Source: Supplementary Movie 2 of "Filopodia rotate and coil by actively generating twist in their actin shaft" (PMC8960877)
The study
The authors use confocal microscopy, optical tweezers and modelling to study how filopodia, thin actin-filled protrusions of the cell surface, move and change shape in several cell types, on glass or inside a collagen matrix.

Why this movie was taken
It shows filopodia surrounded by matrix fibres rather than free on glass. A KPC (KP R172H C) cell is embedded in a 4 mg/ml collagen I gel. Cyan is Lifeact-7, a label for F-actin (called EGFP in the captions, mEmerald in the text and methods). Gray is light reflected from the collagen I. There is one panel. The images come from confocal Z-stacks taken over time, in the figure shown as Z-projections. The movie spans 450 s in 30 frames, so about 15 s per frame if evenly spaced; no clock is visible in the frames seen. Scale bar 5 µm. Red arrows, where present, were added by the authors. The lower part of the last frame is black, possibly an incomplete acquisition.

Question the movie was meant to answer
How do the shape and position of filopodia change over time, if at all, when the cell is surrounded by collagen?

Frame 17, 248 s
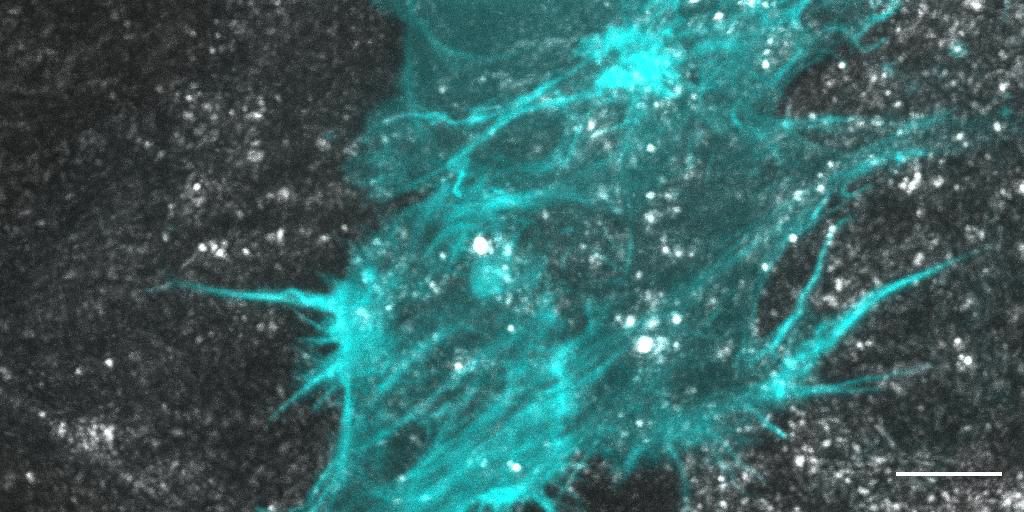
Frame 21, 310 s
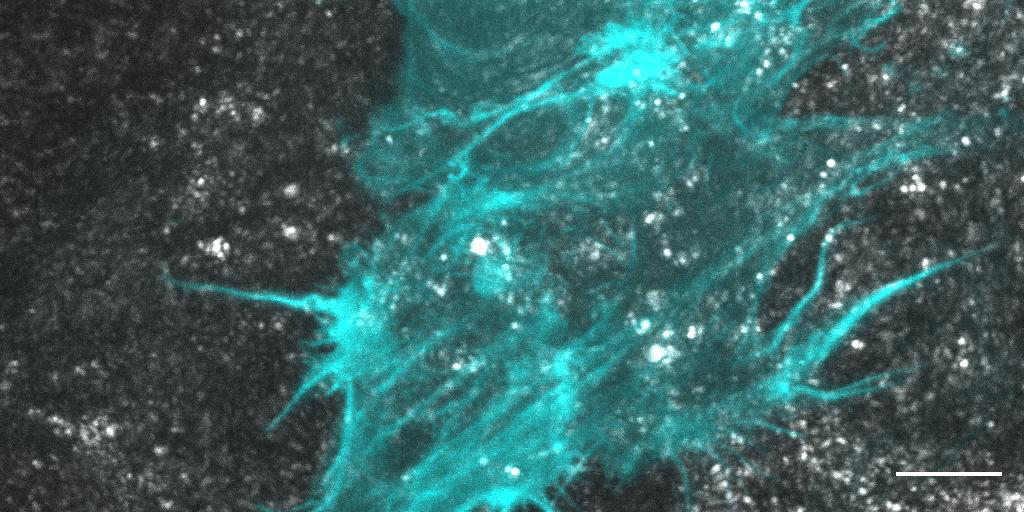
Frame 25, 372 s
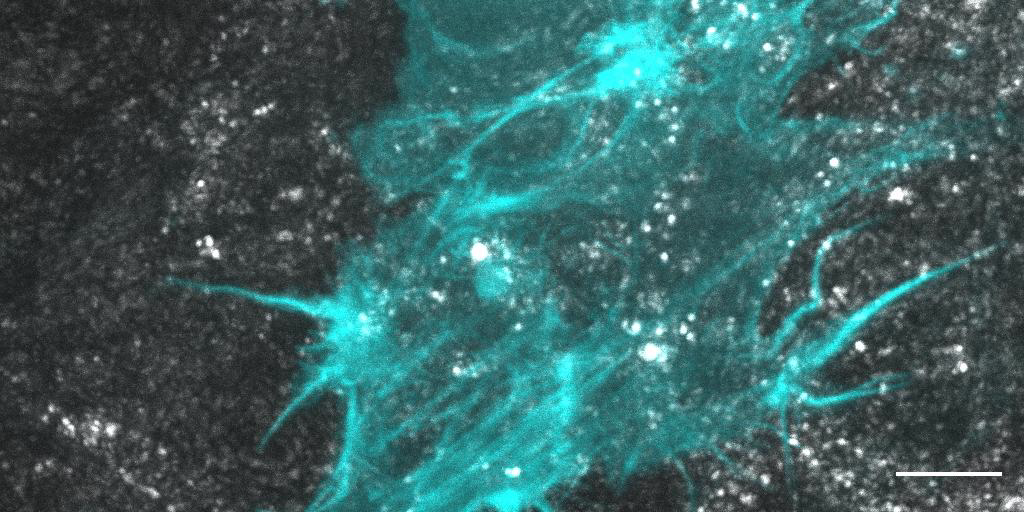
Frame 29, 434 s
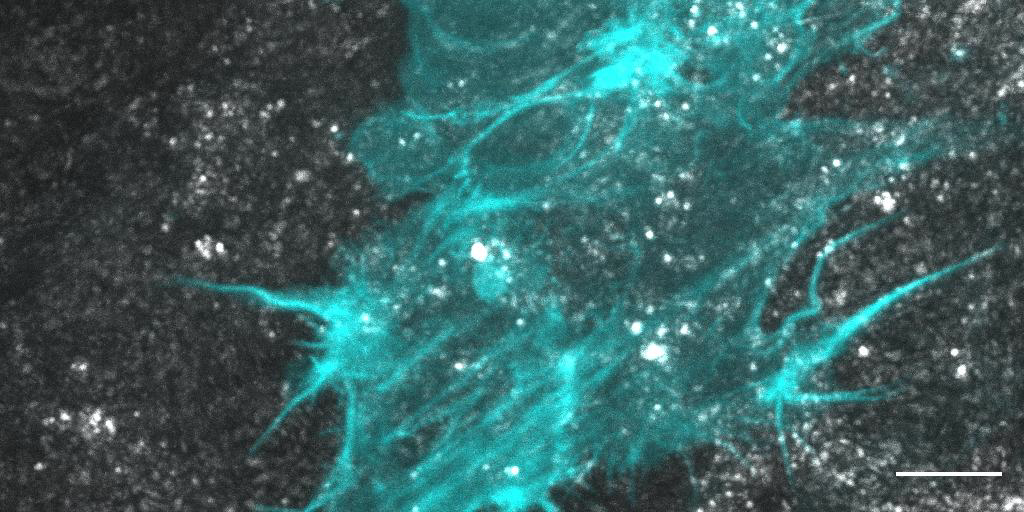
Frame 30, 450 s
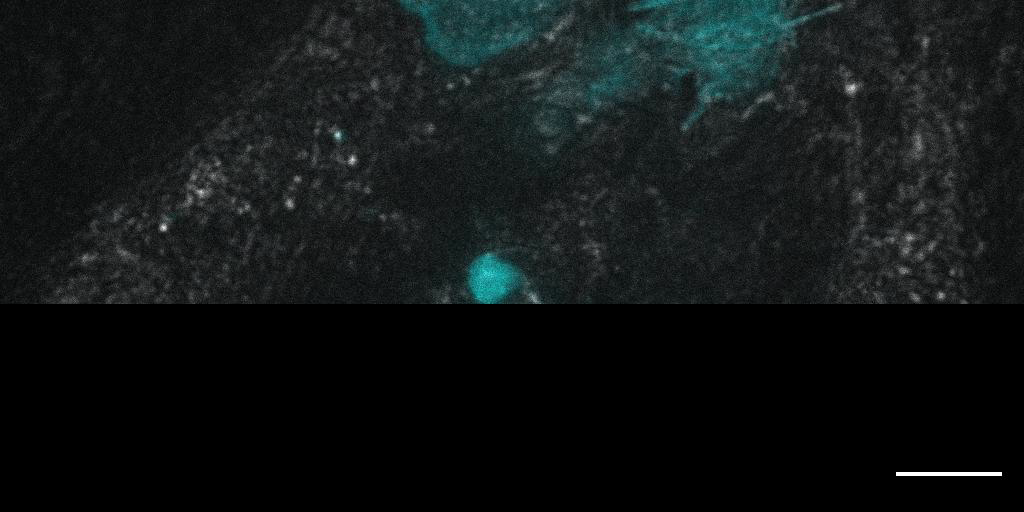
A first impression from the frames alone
The cell margin may advance onto the filopodium's base while its outer part is pivoted, so the base comes to the buckle. Seen: the collagen-filled gap narrows, and its floor moves outward by roughly 1 µm over the movie. The free shaft between the cell edge and the outer elbow shortens, while the outer elbow stays beside the collagen specks and the shaft zigzags. Known: a slender rod shortened between two supports buckles. Inference: an advancing cortex or sheet could compress the bundle from its base, without retrograde flow or axial twist. The earlier notes did not consider this cause. It could act only here, because the thick filopodium kinked early without an obvious margin advance.

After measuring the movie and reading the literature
Cell edge advanced before the filopodium buckled
In one filopodium of one cell, the cell edge crept about 1 µm along the thin protrusion but had stopped by the time it buckled; while the buckle grew, it was mainly the outer contact with the collagen that moved in toward the cell.

What could not be tested comes first: without depth data, marks on the shaft or a perturbation, the force behind the bending is unknown. What follows concerns one filopodium in one cell.

Filopodia are thin rods of bundled actin, and a rod buckles when its ends are brought together. The first reader proposed that the cell edge advanced onto a filopodium's base and squeezed it against a fixed outer elbow.

The edge motion is real. The floor of the dark gap rose from y = 354 to 330 px and the gap lost almost half its area (#18): about 1.2 µm along the shaft, of which perhaps 0.3 µm is shared motion (#27). But the timing fails. At four thresholds the floor moved only -0.02 to +0.03 µm in y after frames 19-21 (#33), whereas tortuosity stayed at or below 1.03 until frame 21 and then climbed to 1.12 (#27).

The fixed elbow also fails. During the advance it moved outward with the floor, keeping the spacing near 6 µm to frame 17 without a buckle. Later it and its collagen specks moved back toward the cell by 0.6-0.8 µm (#27, #33). From frames 19-21 to 27-29 the chord fell 0.49 µm and the arc 0.14 µm, within its spread (#37), as in a bending rod. Elbow changes follow bending changes (rho -0.71, p = 0.04), but the level correlation does not pass a circular-shift test (rho -0.74, p = 0.14); the floor passes neither (#37).

Two other bends in this cell fit. The thick filopodium kinked to 52° with its base within about 5 px (#33), and the lower one bent with its base within 780-783 px while its visible tip retreated (#37). Both lack base advance; only the second shows distal shortening. In Movie 8 the gap beside a bending spike shows no sustained advance (#37).

Gel at and beyond the elbow mostly moved inward while gel under the base and most of the cell interior were nearly still (#27). Traction or rootward flow would explain this, but both are inferences. Against it: a few patches moved little or outward, a cell patch near the base moved inward 0.23 µm (#27), projection may hide tilt, and taking the nearest gel as reference would relabel the approach as cell advance.

The authors mark this region as a buckle in Supplementary Fig. 2b (#15), ascribe buckles to twist and report buckling during pulling in tethers (#14). They do not discuss the edge in what I read. Edge advance along filopodia is known on flat substrates (#30). The only new part is the order of events in one filopodium, so the score is low.

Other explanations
1. Margin advance compresses the base (the first reader's idea). For: a real ~1 µm advance; supports do approach. Against: advance was over before the buckle; spacing stayed near 6 µm to frame 17 and the shaft did not bend (#27, #33); floor position does not track bending (p = 0.54, changes p = 0.26, #37); 2 of 2 other bends in this cell occurred with a near-still base (#33, #37). A delayed effect, or advance relative to nearby gel, is not excluded. About 0.12 as driver.
2. Axial twist (the authors' view). For: tracer beads spiral on tethers (#8). Neither supported nor excluded here: needs Z data. About 0.15 as main driver; also possible alongside the inward pull.
3. Drift, depth change or projection. Drift cannot change floor-to-elbow distance or tortuosity, but tilt in depth can change both. About 0.13.
4. Tip growth feeding shaft rootward behind the elbow. For: outer segment extends from x = 872 to 910 px over frames 19-29 (#33). Against: free arc does not lengthen (#37). Not separable from the best explanation without marks.

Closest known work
PMC8960877 (opened; source, nearest): same filopodium marked as buckling; states that filopodia buckle and pull at once, shown in trapped tethers. Left as new: only the order of events in this one filopodium (edge advance first, then inward motion of the elbow with the gel during the buckle).
PMC4167701 (opened, passages): lamellipodium advances along a filopodium toward an adhesion, and non-adherent distal tips bend. Same: edge moving up a filopodium. Differs: flat glass or soft gel; bending is distal to the adhesion; no base-driven buckling in the passages read.
PMC4593642 (opened, passages): model of filopodia in 3D fibres with traction, retrograde flow and gel compaction; cites buckling instability. Differs: a model, no edge-driven buckle in the passages read.
PMC3605414 (abstract only): mechanics of helical filopodia; no cell-edge motion in the abstract.
PMC5668372 (abstract only): platelet filopodia pull and kink fibres rather than themselves.

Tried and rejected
Region phase correlation for drift gave inconsistent shifts (#3); replaced by patch matching (#20, #27), where several patches remain poor. The mean of three gel specks as a reference was rejected because they move differently (#22). First tracing script failed (#13), rerun (#17, #22); frame 4's base is wrong. Kink position jumps between two bends in frames 19-21, and the thick kink is reliable only in frames 1-5 (#33). The earlier rho of -0.88 (frames 17-29, #27) is not used as evidence: both series trend, and over all frames the shift test gives p = 0.14 (#37). Lower-filopodium tracing stops at x = 855, and its tip is a brightness threshold (#37).

